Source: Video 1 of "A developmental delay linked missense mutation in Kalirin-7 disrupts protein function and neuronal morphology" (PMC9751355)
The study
The authors express Kalirin-7, a Rac1 activator found in dendritic spines, or a patient variant of it (E1577K) in cultured rat cortical neurons (from E18 embryos, transfected after about 3 weeks in culture), and compare dendrites, spines, NMDA receptors and calcium signals.

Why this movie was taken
It is the control condition, a live neuron transfected with mCherry and the calcium sensor GCaMP6, without added Kalirin-7. Red is the mCherry cell fill, showing cell shape; it was acquired as a Z-stack before calcium imaging, so it probably does not change. Green is Z-scored GCaMP6 (each frame minus the time average, divided by the standard deviation), so it shows change in calcium signal rather than raw brightness. The bath contains NBQX and TTX to block AMPA receptors and sodium channels, and magnesium was left out, to isolate calcium entry through NMDA receptors. Single panel, 63× confocal, stated rate 10 frames per second. The printed clock runs 00:00 to 00:23, probably min:s; this does not match 80 frames at the stated rate, so frame spacing is uncertain. No scale bar.

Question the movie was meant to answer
In a control neuron, does the calcium signal change in spines or dendrites, and if so where, when, how strongly and for how long?

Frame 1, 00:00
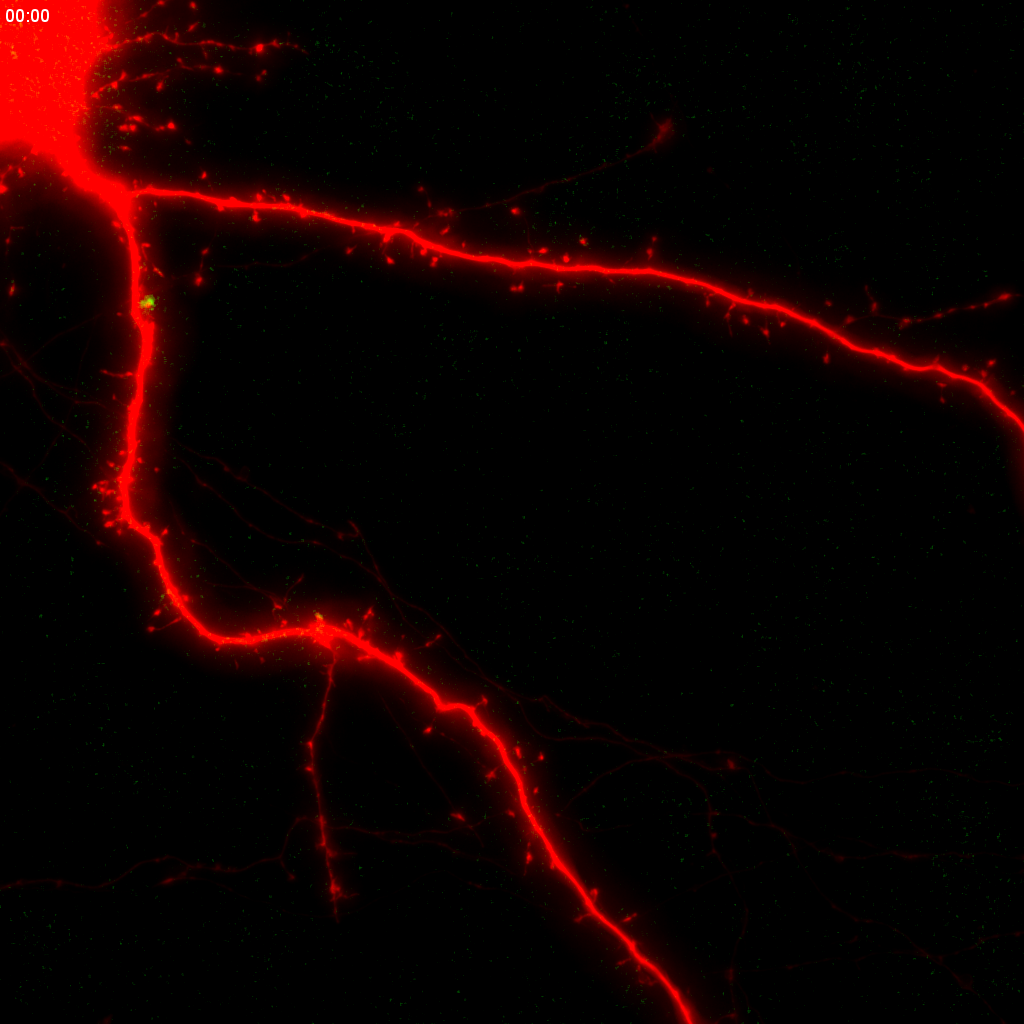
This cortical neuron collects excitatory input on dendritic spines, the small mCherry-filled protrusions lining the two thick dendrites that leave its soma. Each spine head normally holds AMPA and NMDA receptors opposite a presynaptic terminal, while its narrow neck slows calcium exchange with the shaft. Here TTX stops sodium action potentials and NBQX silences AMPA receptors, but terminals can still release single glutamate vesicles spontaneously. Without magnesium to plug their pores, NMDA receptors can pass calcium near resting voltage, so one vesicle could light up one spine. GCaMP6 reports that rise, possibly amplified by internal stores. Kalirin-7 activates Rac1 to shape spine actin and is known to influence NMDA receptors; this neuron, without added Kalirin-7, sets the baseline.

At the start, the neuron is mostly quiet, with one local calcium elevation already under way. GCaMP6 is above its own average in a compact, spine-sized spot against the dendrite close to the soma, and more weakly in a point near the distal branch point of that same dendrite. Neighbouring spines and shaft show no comparable rise, which fits a single-synapse NMDA receptor event rather than a cell-wide spike. Its onset preceded this frame, and the scattered specks, also present off the cell, are probably Z-scored noise.

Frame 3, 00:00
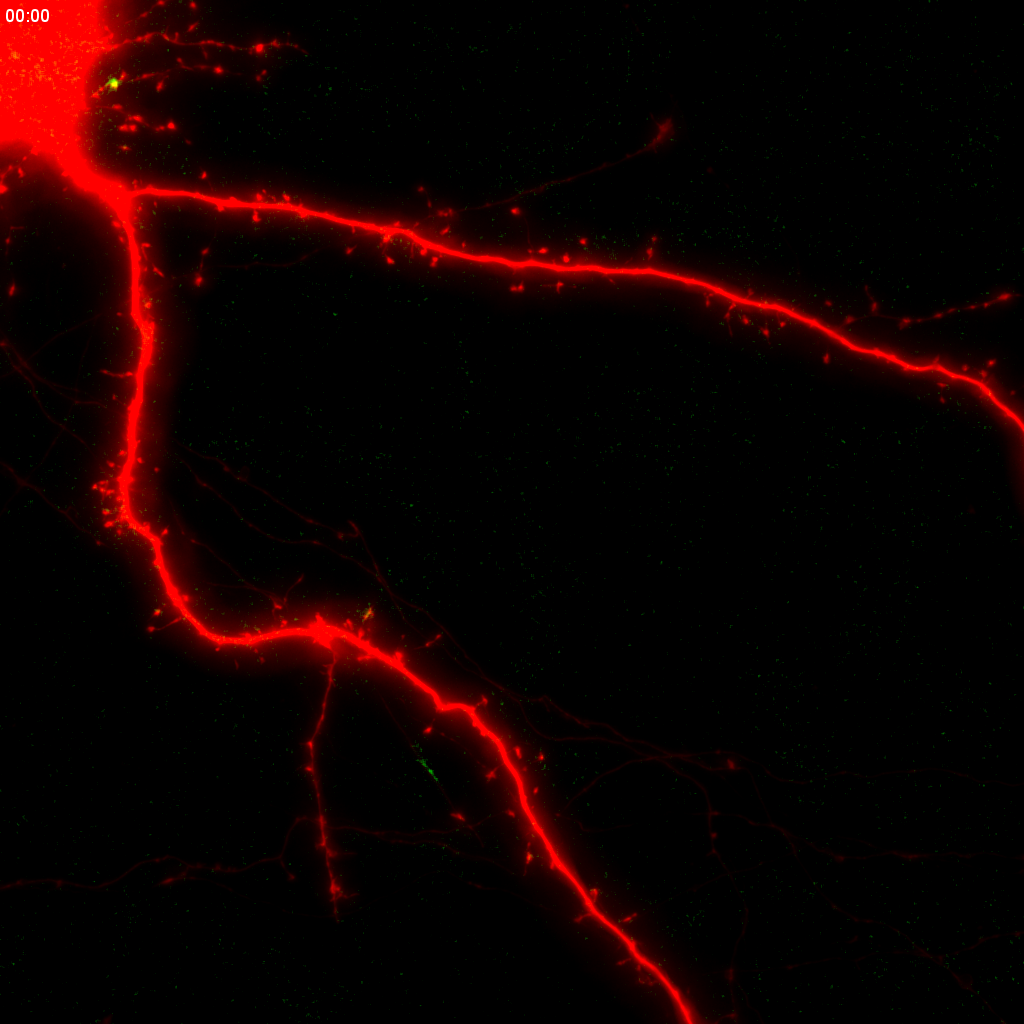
Separate synapses are taking turns, as expected if each spine is driven by its own randomly released glutamate. The spine-sized calcium rise beside the proximal dendrite fades to a trace and then disappears, as does the weaker one at the branch point. Meanwhile a new GCaMP6 signal arises among the small protrusions beside the soma and holds its full strength into the current frame, while a second, smaller one nearby lasts a single frame. NMDA receptors probably opened there, and pumps, exchangers and diffusion probably cleared calcium from the earlier site. The uncertain frame spacing, and GCaMP6's own slow unbinding, prevent a reliable duration.

A spine just beyond the branch point now shows a weaker rise, and GCaMP6 also rises along a short stretch of a faint, thin process below the dendrite. That elongated signal suggests calcium spreading within a narrow neurite rather than being held in a spine head, but whether the process is axon or dendrite is unclear.

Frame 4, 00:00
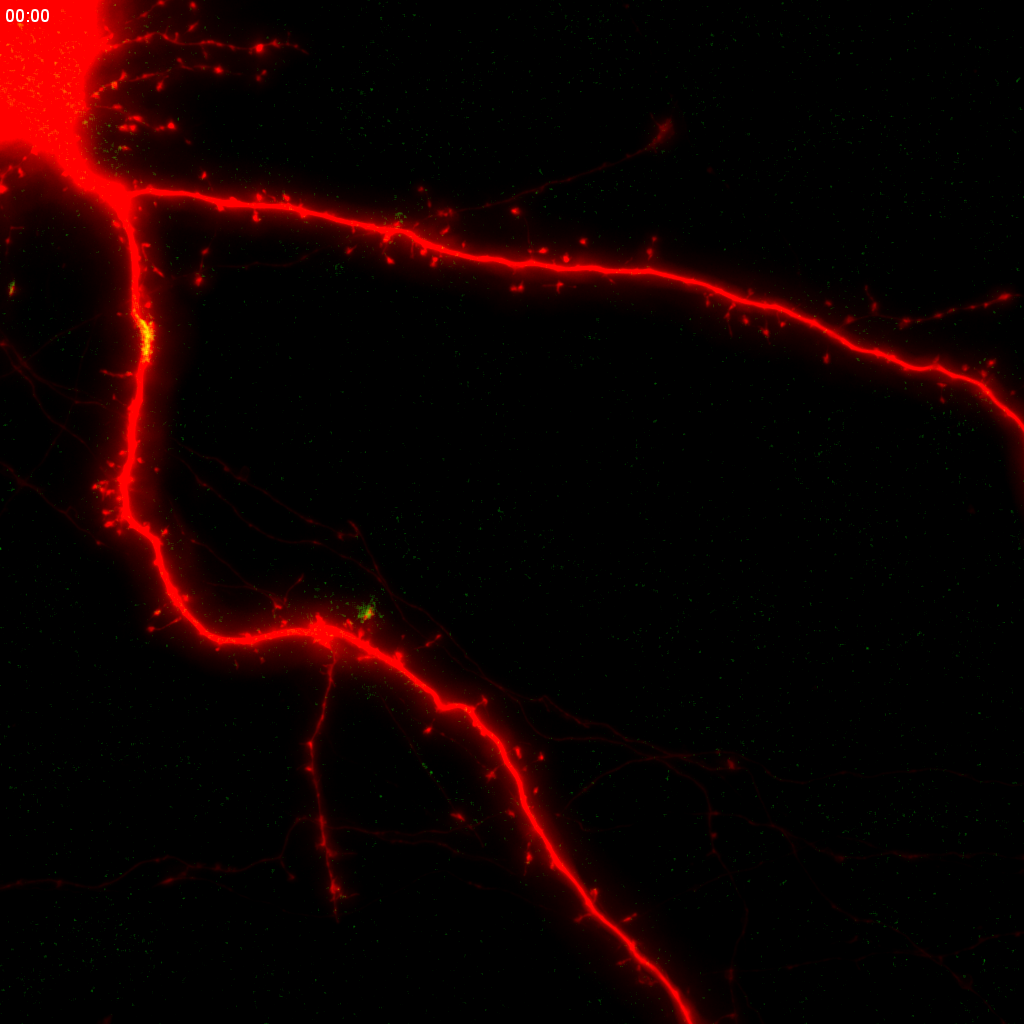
Calcium now rises within a short stretch of the proximal dendrite as well as at individual spines. GCaMP6 climbs along one segment between the soma and the dendrite's first bend, elongated along the shaft and spanning several spine widths, while the shaft on either side stays near its average. This confinement argues against a dendrite-wide spike. NMDA receptors on the shaft or on a spine overlapping it could have started the rise, with diffusion or release from internal stores possibly widening it. TTX and NBQX leave voltage-gated calcium channels available, so these may also contribute.

The spine just beyond the branch point strengthens, with little matching rise in the adjacent shaft, consistent with its neck limiting calcium exchange. The faint halo around it is probably out-of-focus light exaggerated by Z-scoring. Meanwhile, the protrusion beside the soma returns to near baseline and the thin process loses most of its signal. A small, isolated protrusion on the far side of the proximal dendrite from the second dendrite brightens weakly, so activity remains local and asynchronous.

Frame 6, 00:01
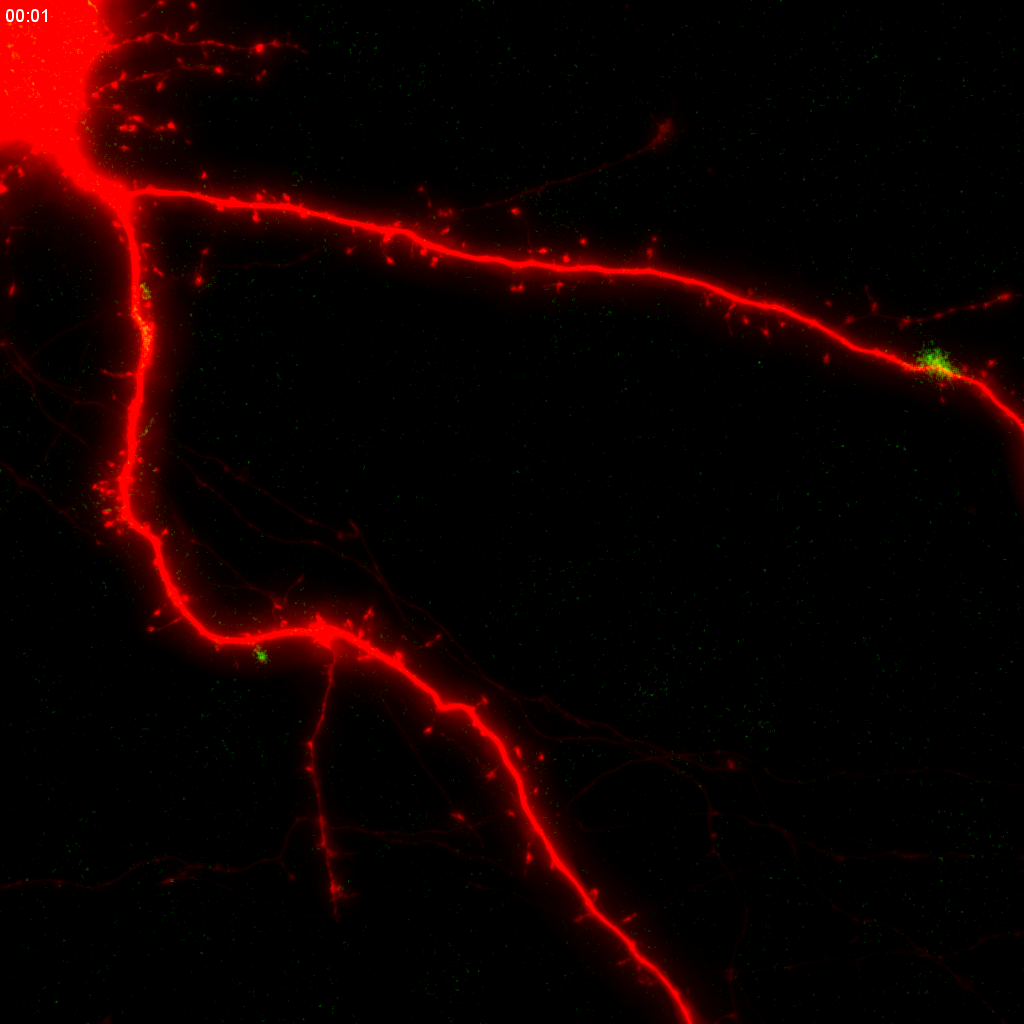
Calcium activity now reaches the second dendrite, which was largely quiet until now. Far from the soma, GCaMP6 begins to rise in a patch on one side of the shaft and keeps strengthening into the current frame, while the dendrite on either side stays near baseline. A build-up over successive frames fits NMDA receptors, which keep reopening while glutamate stays bound, although GCaMP6's own lag would also slow the rise. The patch is fuzzy and overlaps the shaft, so the source may be a spine above or below the focal plane, and spread into the shaft cannot be confirmed.

On the first dendrite, a spine just before the branch point switches on by the current frame, with no matching rise in its shaft. Calcium in the proximal shaft segment drops to a faint remnant within one frame step, then partly recovers in the same stretch and reaches somewhat nearer the soma, where a separate spot appears at the shaft's edge. Renewed entry or a little store release could produce this second phase; it is weaker than the first and still confined, which argues against a regenerative wave. The spine beyond the branch point and the isolated protrusion also fade, probably through calcium extrusion, uptake and diffusion.

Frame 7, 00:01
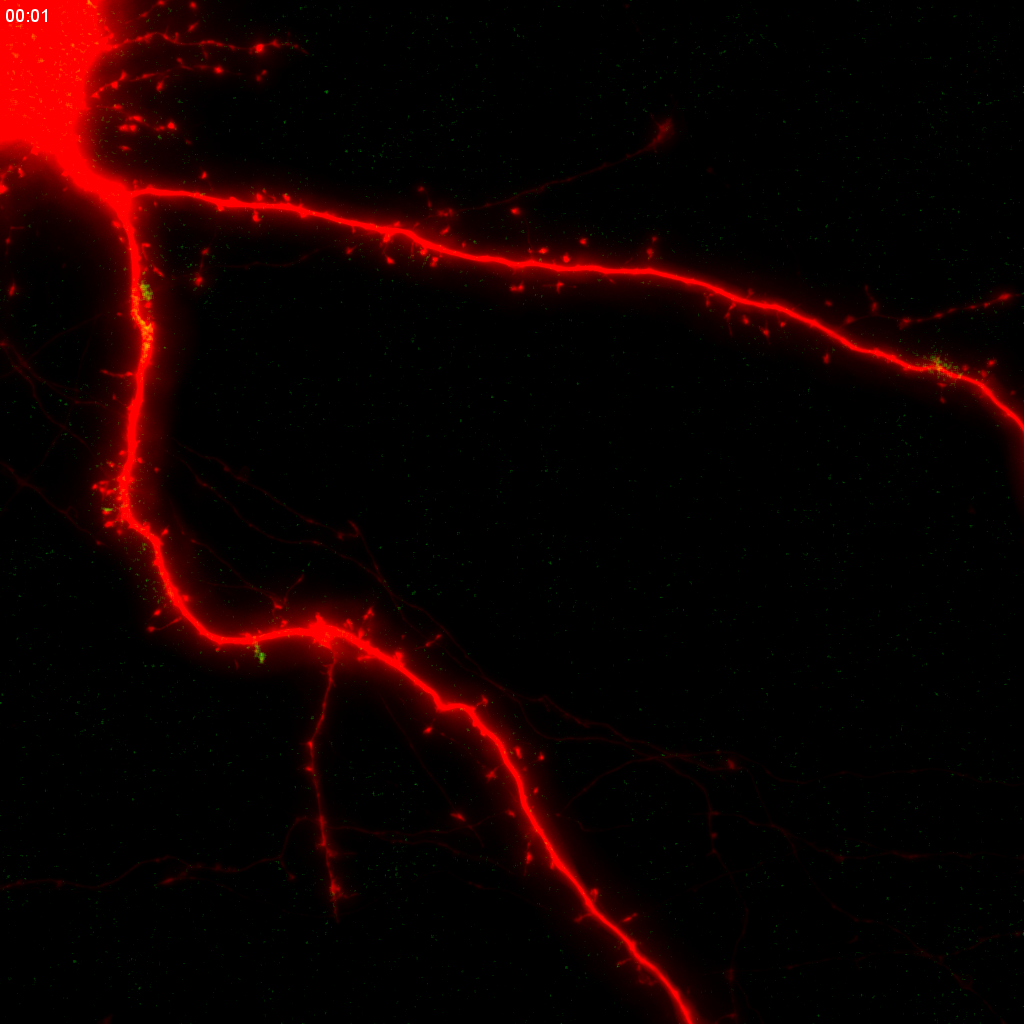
Calcium in the second dendrite is cleared about as quickly as it built up. GCaMP6 in the distal patch falls by roughly two-thirds within one frame step, without appearing farther along the shaft. NMDA receptors there have probably closed as glutamate unbound, letting extrusion, uptake and dilution into the dendrite win. So steep a fall would be fast for GCaMP6 at 10 frames per second, so the longer spacing implied by the clock seems more plausible.

The spine just before the branch point stays elevated, though somewhat weaker, while its shaft remains near baseline. It switched on after the distal patch, so its remaining signal does not show that it holds calcium longer.

Near the soma, the second rise in the first dendrite continues. The proximal segment and the spot at its soma-side edge are both clearly above average, forming a patchy stretch longer than the original one. This looks like real, weaker calcium entry or release continuing around a recently active site, with dilution spreading it, rather than flicker. A tiny signal among the spines clustered at the first bend is less certain.

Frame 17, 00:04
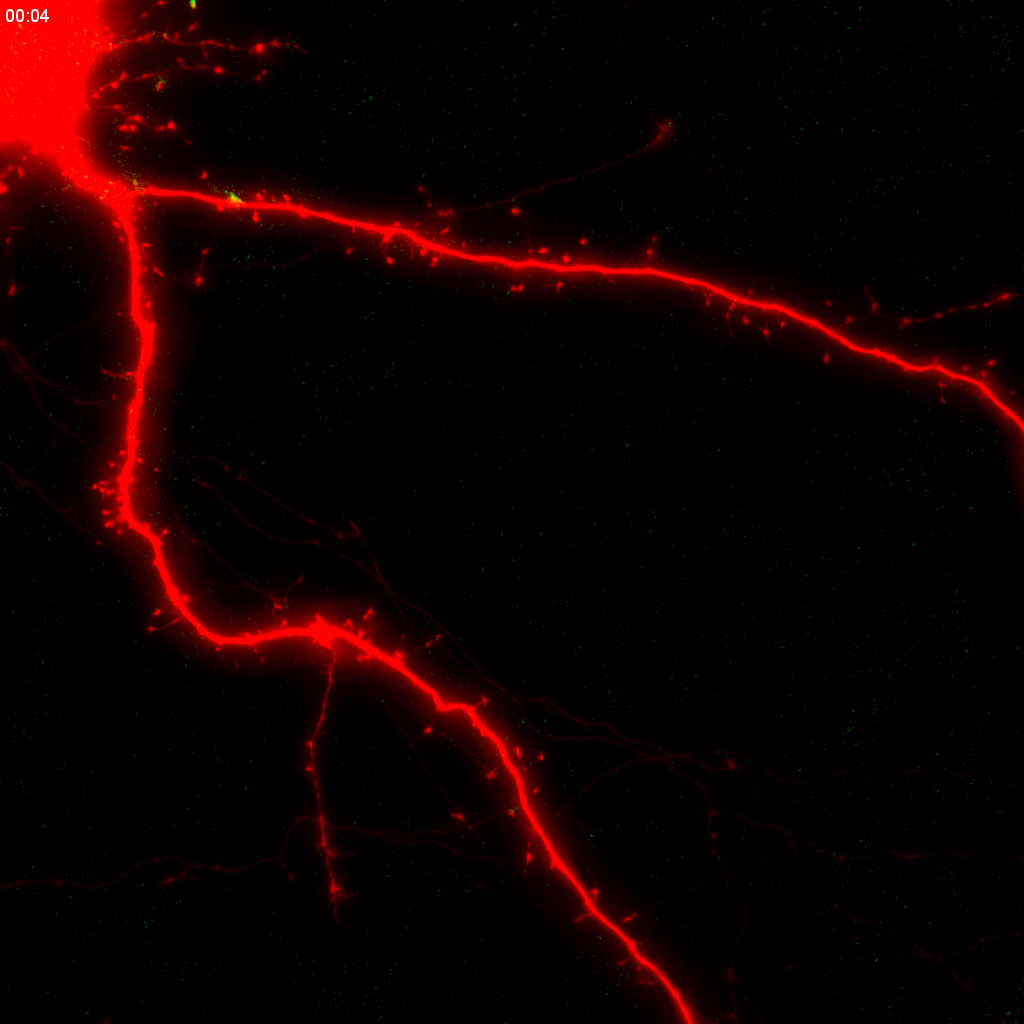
The neuron falls almost silent for nearly a second by the clock, then calcium returns at single sites, as expected when each synapse depends on chance glutamate release. The spine before the branch point, the last trace of the second dendrite's distal patch and the patchy proximal stretch all drop to baseline soon after the previous frame. Calcium is therefore cleared rather than handed on to neighbouring spines or shaft.

The first dendrite's proximal segment then lights up strongly again, mainly in one frame. It probably marks a synapse whose terminal releases often, or a shaft region prone to calcium release, though GCaMP6 cannot separate these. One frame step later a spine far out on the same dendrite jumps to strong and soon fades; the long quiet shaft between them favours two independent releases.

A protrusion beside the soma rises next and is now fading, while another farther from it, lit one frame step earlier, stays elevated. In the current frame a new spot appears at the edge of the second dendrite's proximal shaft, probably a spine, with a faint diffuse rise where the dendrites leave the soma. The shaft between these sites stays near average, so a shared dendritic spike is unlikely.

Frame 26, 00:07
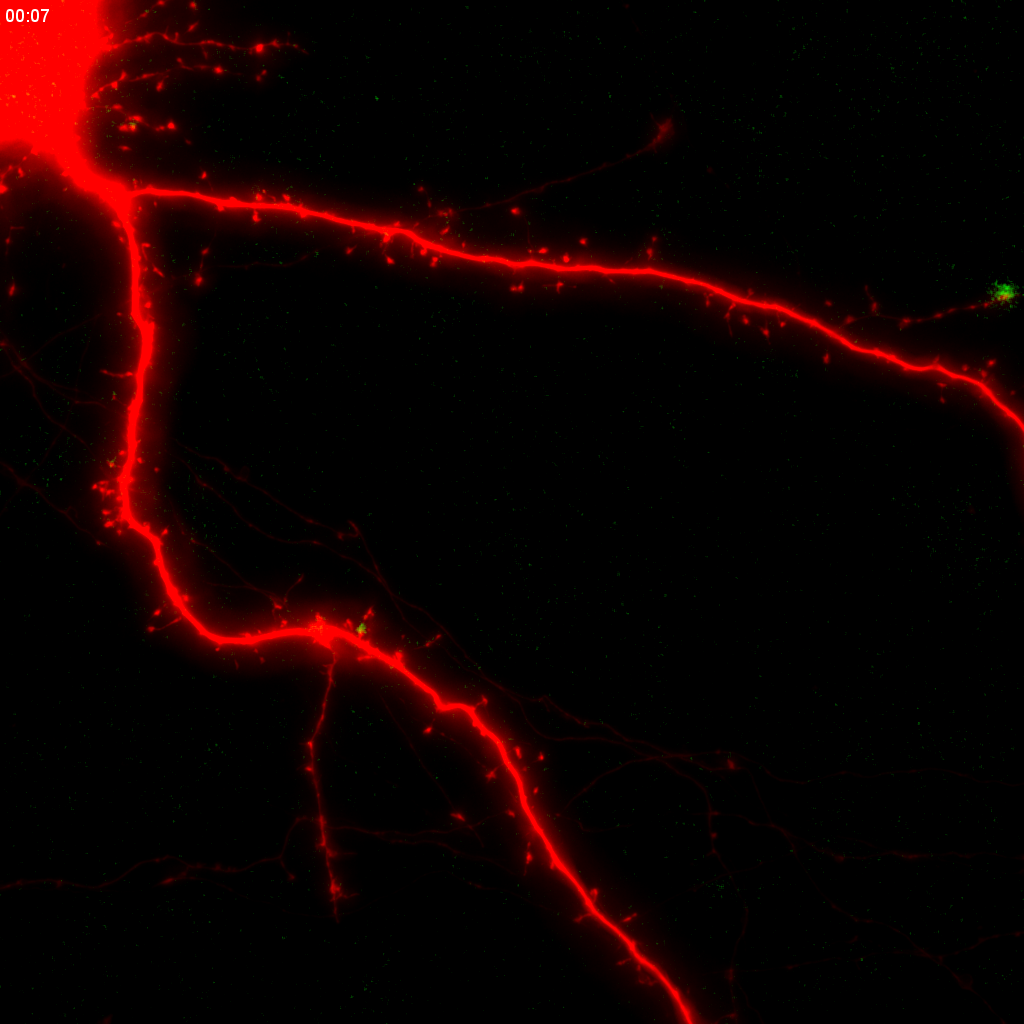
The neuron passes through another lull, then several separate synapses fire in quick succession. The sites active at 00:04 fade, a spot in the fork between the two dendrites rises and clears, and GCaMP6 then stays near average almost everywhere. A fuzzy patch midway along the second dendrite lights first, together with a faint stretch of the thin process that was active at 00:00. One frame step later two protrusions beside the soma and a spine just beyond the first dendrite's branch point join while the patch is already fading. The next step adds the spine just before the branch point, active in the first frame, and on the second dendrite a spine and a short shaft stretch. Staggered onsets with quiet dendrite between them favour chance overlap of spontaneous release over a spreading signal, though a shared rise in release probability cannot be excluded.

Most of these sites are largely cleared by 00:07. The spine just beyond the branch point dims and then brightens again, which suggests repeated release there. Calcium has newly risen at the tip of a thin, beaded process near the second dendrite. The rest of that process stays at baseline, so entry is probably local to the tip, but whether this process is axonal or dendritic is uncertain.

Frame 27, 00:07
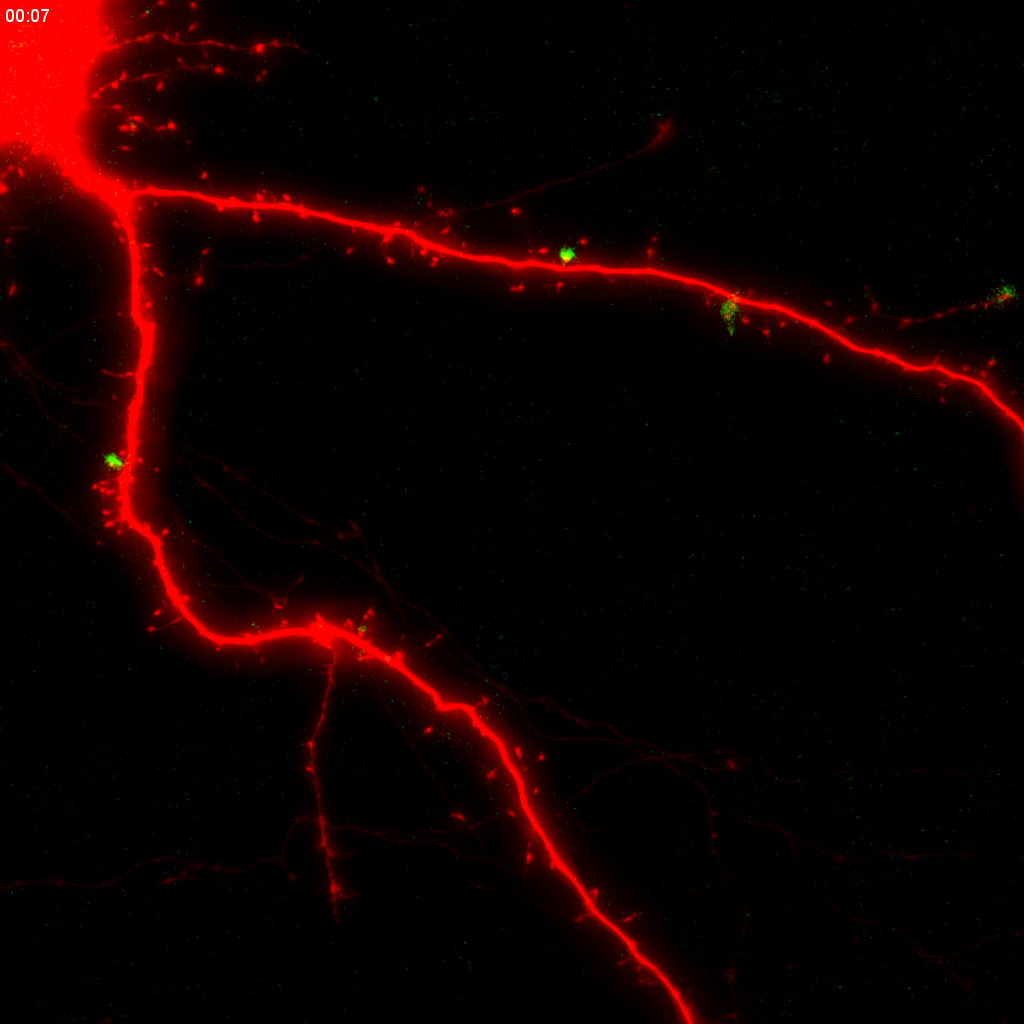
Three more synaptic sites on both dendrites gain calcium almost together, yet each stays separate, so the neuron is still being driven point by point. The strongest new GCaMP6 rise fills a stubby spine midway along the second dendrite. Another appears just above the spine cluster at the first dendrite's bend, where only a faint trace was present in the previous frame. The shaft beside both stays near baseline, which again fits NMDA receptor entry held in the spine head.

The third site looks different. Farther along the second dendrite, a weaker signal runs the length of a thin, filopodium-like protrusion, from the shaft edge toward its tip. Calcium probably spreads more freely there because no narrow neck separates a head from the rest, but a single frame cannot show where it entered.

The beaded process's tip dims in place, with no rise passing to its other beads, supporting local entry. The long-lasting spine beyond the branch point is now nearly cleared.

